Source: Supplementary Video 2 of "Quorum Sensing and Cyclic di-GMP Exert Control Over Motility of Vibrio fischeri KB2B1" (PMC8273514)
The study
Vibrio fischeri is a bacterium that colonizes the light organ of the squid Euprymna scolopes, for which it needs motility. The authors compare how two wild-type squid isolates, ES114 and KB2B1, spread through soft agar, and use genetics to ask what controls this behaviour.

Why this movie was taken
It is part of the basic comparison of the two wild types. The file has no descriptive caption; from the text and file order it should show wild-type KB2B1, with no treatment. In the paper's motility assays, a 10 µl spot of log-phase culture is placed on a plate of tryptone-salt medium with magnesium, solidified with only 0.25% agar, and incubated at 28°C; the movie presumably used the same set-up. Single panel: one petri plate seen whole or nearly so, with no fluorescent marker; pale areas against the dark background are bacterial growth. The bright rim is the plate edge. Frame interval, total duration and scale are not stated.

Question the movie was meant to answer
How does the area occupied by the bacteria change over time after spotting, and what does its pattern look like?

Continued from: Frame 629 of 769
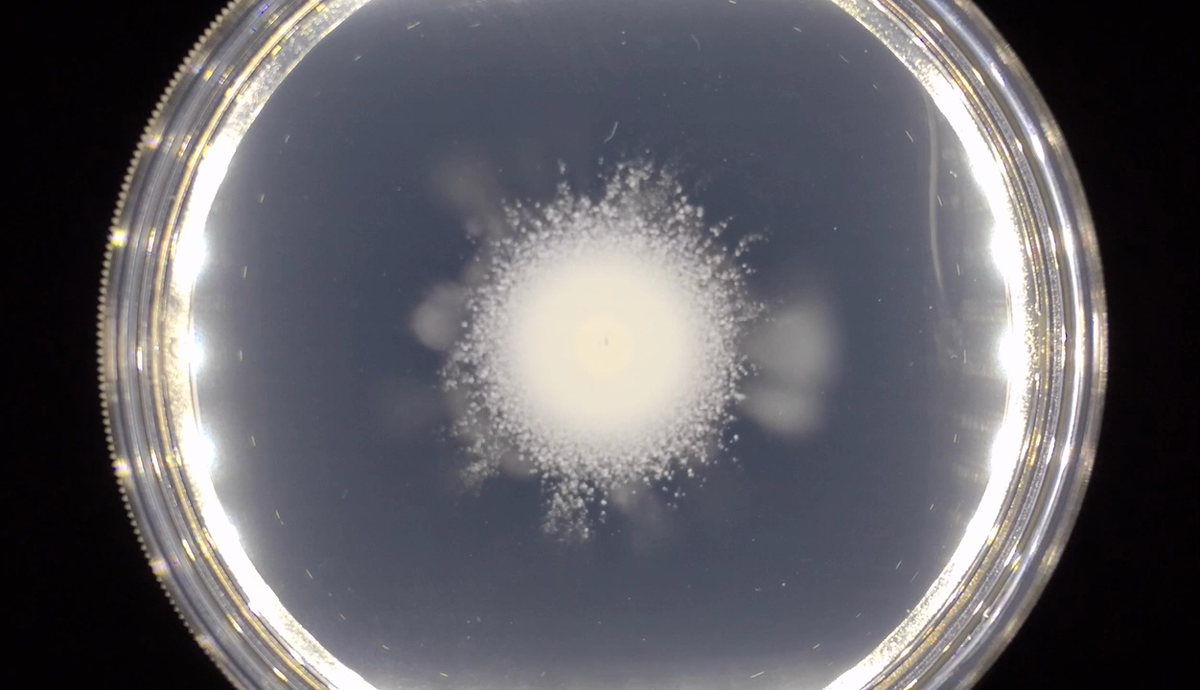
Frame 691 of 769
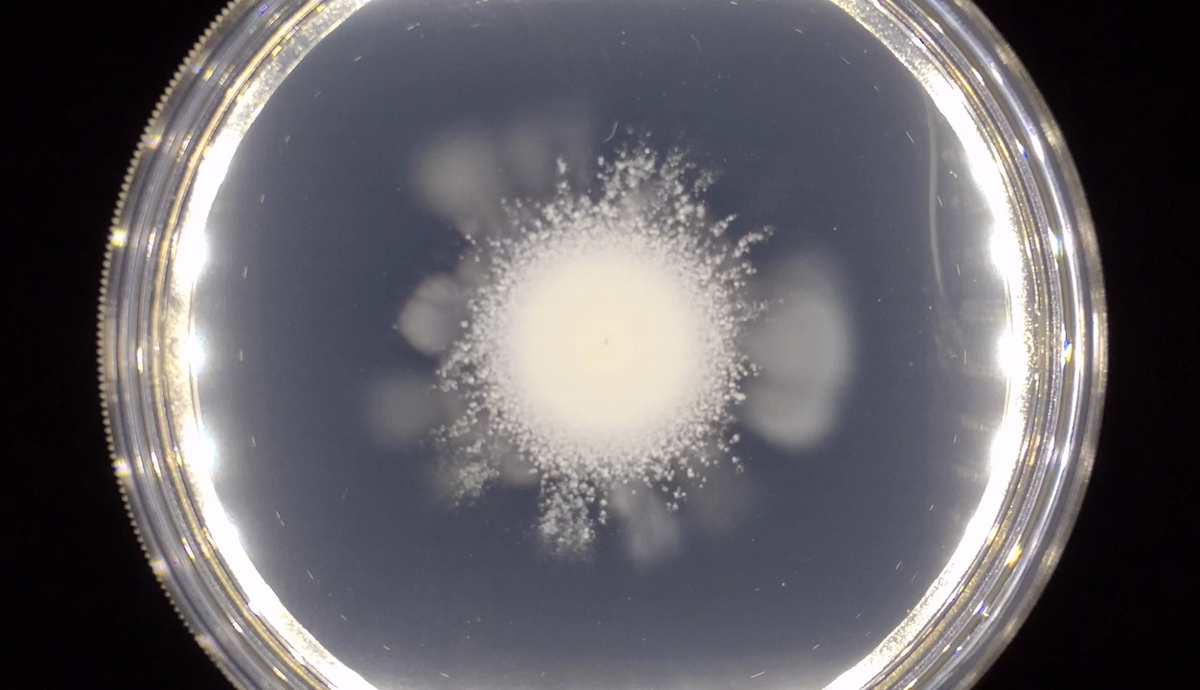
The smooth-spreading cells now account for most of the new ground, roughly three-quarters of it, while most of the clustered population stays nearly in place. The older fans keep advancing steadily and grow denser, so their cells are dividing as well as migrating. The paired lobes fill in the cleft between them and share a fairly sharp, rounded front, much as the original halo did once it organised.

Fainter fans strengthen at several other points, with staggered starts. That many separate origins still fits motile variants arising independently in a large population, but it makes local switching back to swimming, or gel differences, harder to dismiss. The oldest lobe on the opposite side advances at about three-quarters of the paired lobes' pace. A single grain grows at a fixed point just ahead of its tip, so a few cells probably got there first and settled. Clustered growth can therefore start beyond a fan, but this does not show that the fan's own cells are clustering.

The slow clumped edge is only part of the clustered population: tufts at two opposite stretches also advance, by distances comparable to some fans, so clustering does not always stop spread. The interior hardly changes, probably near its growth limit.

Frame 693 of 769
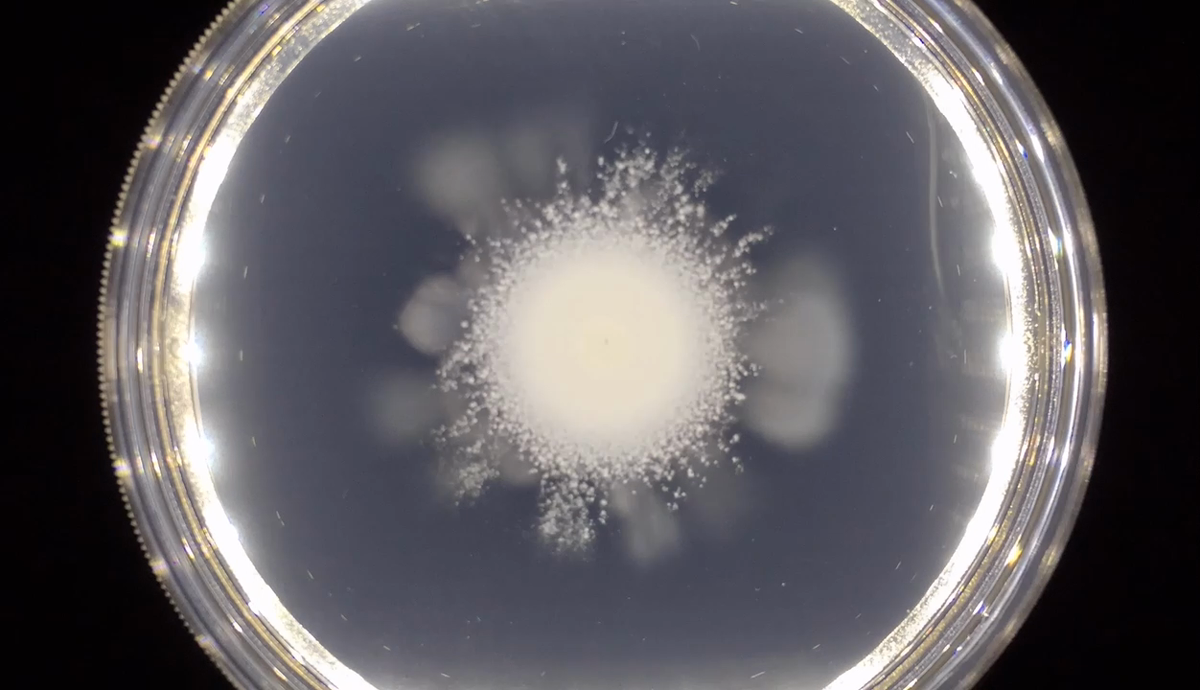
Neither the swimming nor the clustered population visibly changed over these two frames. The smooth fans hold the same outlines, including the paired lobes with their shared front, and the clusters keep their arrangement around the dense interior and in the advancing tufts. At the fans' recent pace, their cells would move too little in this time to detect, so this does not show that migration or division has stopped.

The dense interior and the open agar dim slightly together, as in the earlier abrupt shifts, so a lighting or exposure change is more likely than cells dying or dispersing.

The faintest fans persist at the same places through this shift, which supports sparse populations of cells in the gel rather than glare. It does not help decide between motile variants, reversible switching and local gel differences as their origin.

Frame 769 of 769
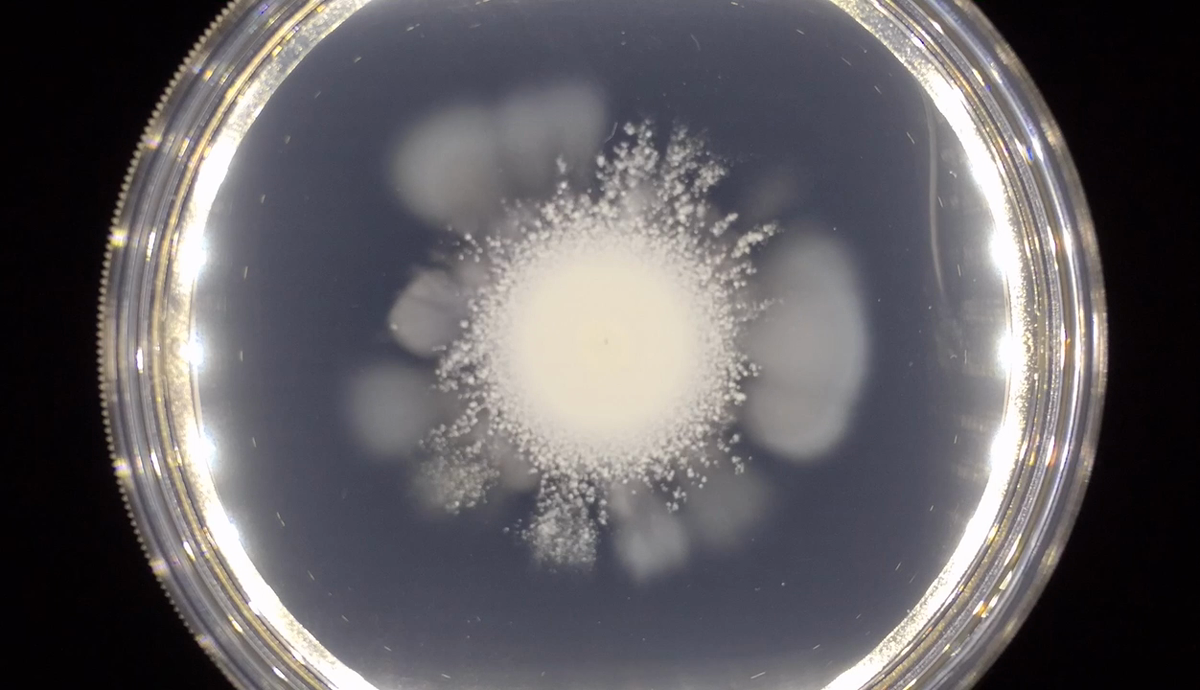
The smooth-spreading cells are now the main colonisers of new ground, and they are still arising at fresh sites. Nearly all the fans advance and grow denser, so migration and division continue together. The weaker partner of one neighbouring pair fills in most, and a faint new fan appears beyond a previously empty stretch of edge. Repeated late origins fit independent motile variants, but also reversible switching as local conditions change.

Several fans are now denser in their outer part than where they meet the clusters, probably because the dense colony has drained nutrients there, though cells gathering toward the front would look similar. There is no clear band at any fan's leading edge.

The oldest lobe opposite the paired ones still advances, at about three-quarters of their pace, and its front reaches and passes the stationary grain that had formed ahead of it. Further along the same side, fine grains multiply inside a hazy tuft that advances at least as fast as the paired lobes, so smooth and clustered growth can share ground; cells may convert between them, or two populations may overlap. The dense interior scarcely widens.

KB2B1 therefore ends as a nearly stalled clustered colony with uneven outgrowths, without the concentric bands known from ES114. Whether the fans are heritable would need cells picked and respotted.

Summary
*V. fischeri*, presumably KB2B1, swims by flagella through pores in soft agar while consuming nutrients and dividing. Chemotaxis along self-made gradients probably guides the spread, but this movie does not test it. The frame interval is not stated, so times are frame numbers.

The cells stayed in the inoculum until about frame 60, then spread as a faint halo. By frames 193–289 the population was a smooth disc advancing at nearly constant speed, as expected when division keeps supplying the front. Around frame 343 the edge turned ragged, and by frame 441 new ground was filling as small clumps while the older interior stayed smooth and grew denser. By frame 531 the clumps were separate grains, some detached; each stayed where it formed while new ones appeared ahead. This clustered edge slowed by frame 629 and then nearly stopped, though clustered tufts kept advancing locally. Smooth fans, first visible from about frame 500, arose at several sites and supplied most of the later expansion through frame 769.

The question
The movie answers this partly: the pattern is clear, but without time or scale no absolute speed can be given. Relative to the spot (frame 1), the colony is a little over four times as wide at frame 289 and nearly six times at frame 441, roughly 18 and 32 times the area. With its fans it covers about 70 times the spot's area at frame 629 and 120 times at frame 769. Spread is delayed, fast at first as the halo appears, then steady and circular. It becomes uneven as most of the clustered edge slows, yet total area grows faster than before once the fans open. The pattern passes from smooth disc (289) to mottled belt (441) to separate grains and fans (629, 769). No concentric bands form. The companion movie, presumably ES114, does form sharp concentric bands behind a smooth front that is still moving steadily at its end, so the missing bands and the clumping are not simply features of the assay. The growth never reaches the plate wall. Strain identity is inferred, and this is one plate.

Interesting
First, smooth fans appear at separate sites and staggered times. They could be motile variants, reversible switching or local gel differences. I favour variants, with moderate confidence. Respotting cells from fans and grains, then sequencing any that keep the difference, would test this.

Second, the population changes from smooth to clustered spread around nearly the whole edge at once, which suggests a shared trigger such as cell density, depletion or cyclic-di-GMP. In *V. fischeri*, cyclic-di-GMP [PMC8576532] and the quorum-sensing regulator LitR [PMC11841056] both restrain motility. The change is certain; the trigger is a guess. Varying inoculum and nutrients, imaging a cyclic-di-GMP reporter, and comparing quorum-sensing mutants would help. The grains do not move, which favours microcolonies, but microscopy is needed to exclude swimmers held in place by released attractants.

Third, the clustered and smooth states may interconvert: fine grains multiply inside a hazy tuft that advances at least as fast as the paired lobes (frames 691–769). Two overlapping populations at different depths could look the same, so confidence is low. Differently labelled fan and grain isolates, mixed and imaged through the gel depth, would separate these.

